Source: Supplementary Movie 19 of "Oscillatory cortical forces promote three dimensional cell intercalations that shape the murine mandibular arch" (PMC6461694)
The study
The authors image live, intact mouse embryos at about the 19 to 21 somite stages (around E9) and ask how cell behaviours and forces relate to the shape of the mandibular part of the first branchial arch. They compare its middle and distal regions, and normal and mutant embryos.

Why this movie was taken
It belongs to a pair (Movies 19 and 20) following cytosolic calcium in mesenchymal cells of the arch. Embryos were incubated with the calcium indicator X-rhod-1 AM (red, brighter when calcium is higher). One panel, a single confocal plane; only red is visible. The printed clock runs from 00:00:00 to 00:20:00, read as 20 min, with 11 frames, so about 2 min apart. No scale bar. The embryo is presumably not mutant and may also carry a vinculin tension sensor, not visible here. The movie's own legend was not available; the order in the text suggests the middle region, but this is unsure.

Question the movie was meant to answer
How does the cytosolic calcium signal in these mesenchymal cells behave over 20 min, and how does it compare between arch regions?

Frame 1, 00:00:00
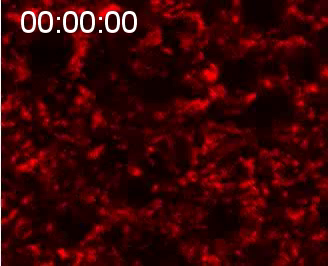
The mesenchyme of the mandibular arch, mostly neural crest cells around a mesodermal core, is a crowded, three-dimensional tissue whose cells push and pull on neighbours and matrix as the arch takes shape. In such cells, calcium enters the cytosol through membrane channels or is released from the endoplasmic reticulum, and pumps then clear it. While raised, it can act through calmodulin and myosin light chain kinase to make cortical actomyosin contract. Repeated calcium rises could therefore drive the fluctuating cortical tension that lets cells exchange neighbours, and regional differences in them could help the middle and distal arch take different shapes. The movie asks whether calcium fluctuates here.

At the start, X-rhod-1 signal is very uneven: small, intense patches and short strands, some probably parts of single cells, lie among dim cytoplasm and nearly dark areas, with no wavefront or broad domain of raised calcium. Cells may thus be at different calcium levels, but one frame cannot prove it. X-rhod-1 is not ratiometric, so uneven loading would look similar, and rhod-type dyes can also collect in mitochondria, which might explain the granular patches. Dark areas could be nuclei, matrix-filled gaps or poorly loaded cells. Only brightening and dimming at the same place will reveal calcium dynamics.

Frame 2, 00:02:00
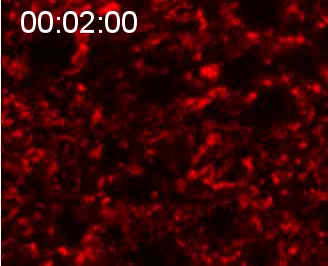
The mesenchymal cells keep their coarse pattern of X-rhod-1 signal while its fine pattern is reworked, and no calcium rise spreads through the tissue. Several of the brightest patches and the largest dark areas stay in place over these two minutes, so they probably reflect stable differences such as dye loading, dye held in organelles, or gaps and nuclei, rather than brief calcium spikes.

Between them, many small spots and strands fade, appear or change shape. On one side of the arch field, for example, a cluster of spots gives way to a continuous thin strand, perhaps a cell edge or process. Local, unsynchronised calcium release and clearance could do this, but so could mitochondria or cell processes moving through the single focal plane. Calcium transients in other cells often last seconds to tens of seconds, so two-minute sampling could miss whole rises and falls. Fluctuation is therefore plausible but not yet shown.

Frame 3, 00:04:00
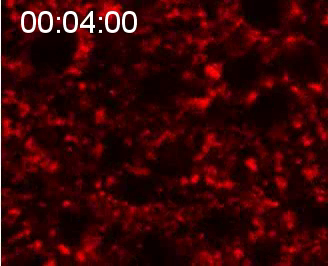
Individual mesenchymal cells, or parts of them, keep changing X-rhod-1 signal independently. In the area that changed most, several compact patches become brighter or more solid, while the long thin strand beside them shortens and thickens. Neighbouring patches barely change, so no calcium wave or shared rise links these cells. Local calcium release could brighten single patches, but the simultaneous changes in shape and slight shifts in position fit equally well with organelles or cell processes moving through the focal plane.

Some dark areas now stand out as rounded spaces edged by granular signal, one with a clear arc of small spots along its border. These could be nuclei ringed by cytoplasm. X-rhod-1 free in the cytosol would normally enter nuclei too, so if they are, much of the bright signal probably comes from dye held in mitochondria or other organelles, and its flicker would report cytosolic calcium only partly. Matrix-filled gaps remain possible.

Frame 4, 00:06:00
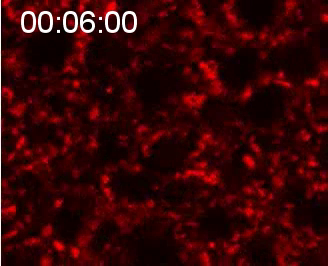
The mesenchymal cells move together by a small, shared step, with bright patches and dark spaces shifting the same way, probably from whole-tissue or embryo drift. Some of the position changes noted earlier may have the same cause, and brightness measured at a fixed point would then mimic calcium change.

Once that shift is allowed for, signal still changes independently from place to place. Beside one large dark space a compact spot fades, while not far away a short strand brightens next to a patch that holds steady. One bright patch lengthens, and separate spots nearby now look like a continuous strand. Such opposite changes between neighbours argue against a shared calcium rise; local calcium release, or mitochondria and processes crossing the plane, remain possible.

The rounded dark spaces travel with their granular borders, and one is now more fully edged. That suits nuclei ringed by dye-filled organelles, though matrix gaps would move the same way.

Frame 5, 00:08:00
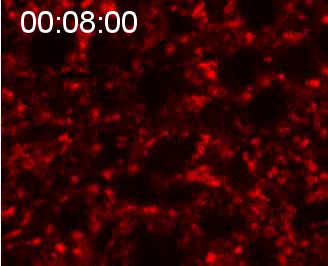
The mesenchymal cells rework their fine X-rhod-1 pattern throughout the field, again without a calcium wave or shared rise. In the region that changed most, a compact patch and the short strand beside it are replaced by a forked structure, scattered spots nearby give way to a longer strand, and a strand-and-patch pair fills into a solid wedge. A calcium spike in a fixed volume of cytoplasm should mainly change brightness, so these changes of shape point more to dye-filled organelles or cell processes moving. In other cells, mitochondria can travel several micrometres in two minutes, ample time for this.

Several large dark spaces stay put while the granules around them change, and the arc bordering one breaks up and dims. That suits lasting nuclei surrounded by mobile organelles, though gaps bordered by moving processes would also fit. Because the reworking is so widespread, a slight shift in focal depth may contribute, so local calcium fluctuation remains possible but unproven.

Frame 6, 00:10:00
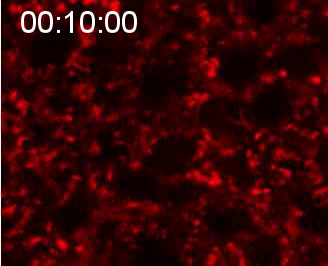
The mesenchymal cells again keep their overall layout while redistributing X-rhod-1 signal within it, and halfway through the recording no calcium wave or shared rise has appeared. The forked structure separates into two spots, the solid wedge draws into a shorter, two-lobed bright patch, and scattered spots beyond them now form short arcs around a small dark gap. Signal lost in one place and gained close by is what moving organelles or processes would give, though paired local calcium changes could look the same.

A faint strand beside one large dark space becomes a clearer Y, probably thin cytoplasm or processes where cells meet. The dark spaces may not all be alike: the central one holds a weak, even signal, while others look nearly black. The former suits a nucleus with a little free dye, the latter a gap or poorly loaded cell, but out-of-focus light could blur this distinction.

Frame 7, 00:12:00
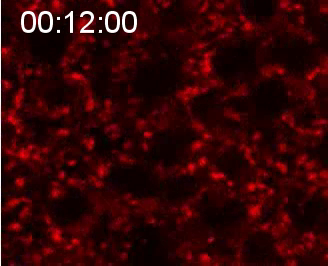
The mesenchymal cells shift together by their largest step so far, roughly a fifth of the width of a nucleus-sized dark space, with dark spaces and the bright patches beside them moving the same way. Tissue or embryo drift therefore explains part of this interval's change. Even allowing for that, the fine X-rhod-1 pattern is altered more than in any earlier step, while the field dims by about 4%; there is still no wave or shared calcium rise. The two-lobed patch breaks into separate spots, while on the other side of the arch field a diffuse patch gives way to a bright arc bordering a dim space.

A short, brighter rod now lies where the faint Y was, which weakens my reading of the Y as thin cytoplasm where cells meet; a mobile organelle or a slightly different plane fits as well. Granules now ring another dim space more clearly, again suiting perinuclear organelles, probably mitochondria. Because the larger change comes with drift and slight dimming, some movement in depth is likely, and local calcium release cannot be separated from it.

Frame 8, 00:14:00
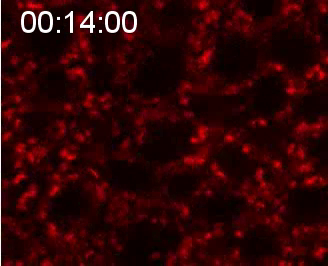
The mesenchymal tissue shifts again in the same direction, by about an eighth of a nucleus-sized space, and its X-rhod-1 signal dims almost everywhere, by about 7%. A calcium fall shared by many cells could dim the field, but this dimming comes with drift and with extensive replacement of granules, so a change in focal depth is the likelier cause.

The large dark spaces keep their outlines, and the dim space beside the earlier bright arc darkens into a more distinct, nucleus-like space. That suits a plane cutting the cells at a new depth: nuclei are several micrometres deep, so a shift of about a micrometre could swap thin organelles in view yet barely alter most nuclear outlines. The bright arc shortens and breaks into spots, a strand and neighbouring spots beside one dark space give way to a thick, curved rod, and a compact bright patch disappears. Organelle movement or a local calcium fall could contribute to any of these, but this interval cannot isolate either.

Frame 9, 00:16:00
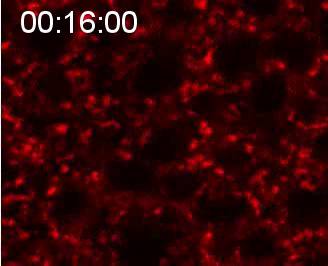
The mesenchymal cells hold almost the same position this time, and X-rhod-1 signal changes cell part by cell part without a calcium wave. The field brightens by only about 3%, a small and patchy recovery from the preceding dimming rather than a clear shared calcium rise. Two neighbouring compact spots persist with similar brightness, while structures close to them change: a short strand shrinks to one spot, and a thick bar thins into a narrow strand. So the view has not been wholly replaced, although a small depth change could still remove thin organelles selectively.

Around one large dark space, the bright granules on one flank and a pair of spots below disappear, while patches on the opposite side join into a longer strand. Local calcium falls or mitochondria leaving the plane could explain the losses; process or organelle movement, or a plane now cutting along a structure, could give the strand. The space stays dark and sharply bounded against weak, even signal. If that signal is free cytosolic dye, which should enter nuclei, this space may be a matrix gap, so my nuclear reading is less secure here.

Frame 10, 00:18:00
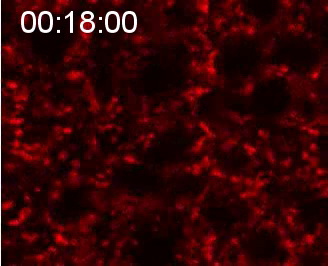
The mesenchymal tissue now drifts back, reversing its earlier direction by about an eighth of a nucleus-sized space, and its fine X-rhod-1 pattern goes back with it. The arrangement resembles 12:00 more than 16:00: the bright arc that had broken up beside a dim space is again continuous, or nearly so. Signal across most of the field also recovers by about 4%. Calcium fluctuations or wandering organelles would hardly rebuild the same pattern together with the tissue's position, so much of the change since 12:00 probably came from the focal plane moving through the cells and returning. The granules themselves may have stayed largely in place.

One pair of spots bordering a dark space keeps its spacing through the drift, yet the brighter one dims by about a third while its companion changes little. A local calcium fall would look like this, but so would an organelle slipping partly out of the plane. Elsewhere a cluster of granules becomes branched strands and two spots link into a bent strand, which could be movement or the same depth change. Any calcium fluctuation here is local or hidden by this motion.

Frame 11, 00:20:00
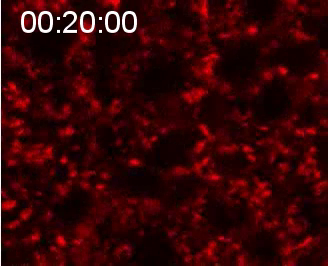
The mesenchymal cells end close to their 10:00 arrangement: the tissue drifts back a little further, signal recovers by another 3% or so, and fine granules again match that frame about as well as two frames only two minutes apart match each other. The bright arc also gives way to a compact blob like the one there before it formed. Many dye-filled granules, probably mitochondria, therefore seem to have kept their places for ten minutes while the focal plane moved away and returned.

Some local change remains. An angled strand and the patch beneath it persist, while nearby the branched strands and bar break up into a lumpy cluster. Above a dim space, a faint patch becomes a bar and the compact spot beside it becomes two, without a large gain in peak brightness, so reshaping or a depth change fits better than a calcium spike.

Over 20 minutes no calcium wave appears, and the field's partial recovery after 14:00 follows the returning position, so it is not good evidence of a shared calcium rise. Local calcium fluctuation remains possible, but two-minute sampling cannot give its duration or frequency. Contraction was not measured here.

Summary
Mesenchymal cells can raise cytosolic calcium by letting it in through membrane channels or releasing it from internal stores, then pump it away. While raised, calcium can activate myosin through calmodulin and myosin light chain kinase, so repeated rises could make cortical tension fluctuate and help cells rearrange as the arch takes shape.

From 00:00 to 10:00, the cells keep a lasting coarse layout while the fine X-rhod-1 pattern changes gradually, with no wave or shared rise. Spots become strands, arcs or rods and break up again. Several rounded dark spaces edged by granules, clearest from about 06:00, are probably nuclei, although some may be matrix gaps. From 10:00 to 14:00 the tissue drifts, the field dims to about 15% below its starting level and many granules are replaced. Then this reverses: position, brightness and fine pattern partly return, so 18:00 resembles 12:00 and 20:00 resembles 10:00. A reversible shift of the focal plane through the tissue explains this best. Many dye-filled granules probably stayed in place; organelle movement and local calcium changes may add to it.

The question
The movie answers the question partly. The X-rhod-1 signal is uneven and varies locally, and no frame shows a wave or a sudden coordinated rise. The whole field does dim by 14:00 and recover by about 11% by 20:00, but together with drift and the return of the same granules, so depth is a better explanation than synchronised calcium. The candidate local changes are weak. A compact patch lost by 14:00 vanishes when the view is most displaced, one of two paired spots that dims by a third at 18:00 was bright mainly at 14:00 and 16:00, and the reshaped patch at 20:00 gains little peak brightness. Unsynchronised cytosolic calcium fluctuation is compatible with the movie but not shown by it, and two-minute sampling cannot give duration or frequency. In growing chick feather mesenchyme, both sporadic transients on the scale of seconds and slower, synchronised calcium oscillations occur (PMC6299091); the former would be missed here. The companion Movie 20, sampled the same way, has a similarly granular signal that dims steadily by about 16% and shows no return to an earlier pattern and no shared rise. The dye is not ratiometric and which region each movie shows is unsure, so the pair does not establish a regional difference in calcium.

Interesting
First, granules ring dark spaces and many return to the same arrangement after ten minutes. X-rhod-1 has been used as a mitochondrial calcium probe in endothelial cells (PMC3473031), so the dye here may sit in mitochondria that are held in place, and the signal may report cytosolic calcium only partly. I am moderately confident. Mitochondrial and nuclear markers, with a cytosolic GCaMP imaged every second or so, would test this.

Second, bright patches stay beside the same two upper dark spaces from 00:00 to 20:00 while nearby granules change. Cells may hold organelles on one side of the nucleus, perhaps reflecting polarity. My confidence is low, because cell boundaries are unseen. Membrane, centrosome and Golgi markers would show whether the clusters lie in a consistent direction.

Third, the tissue moves away between 10:00 and 14:00 and partly comes back by 20:00, and the central dark space, indistinct at 00:00, is clear by 06:00 and persists. The embryo may have flexed, or the stage or mount may have drifted; the latter is at least as likely. The reversal itself is well supported, its cause is not. Fast z-stacks with nuclear labels and fixed reference beads would separate these.

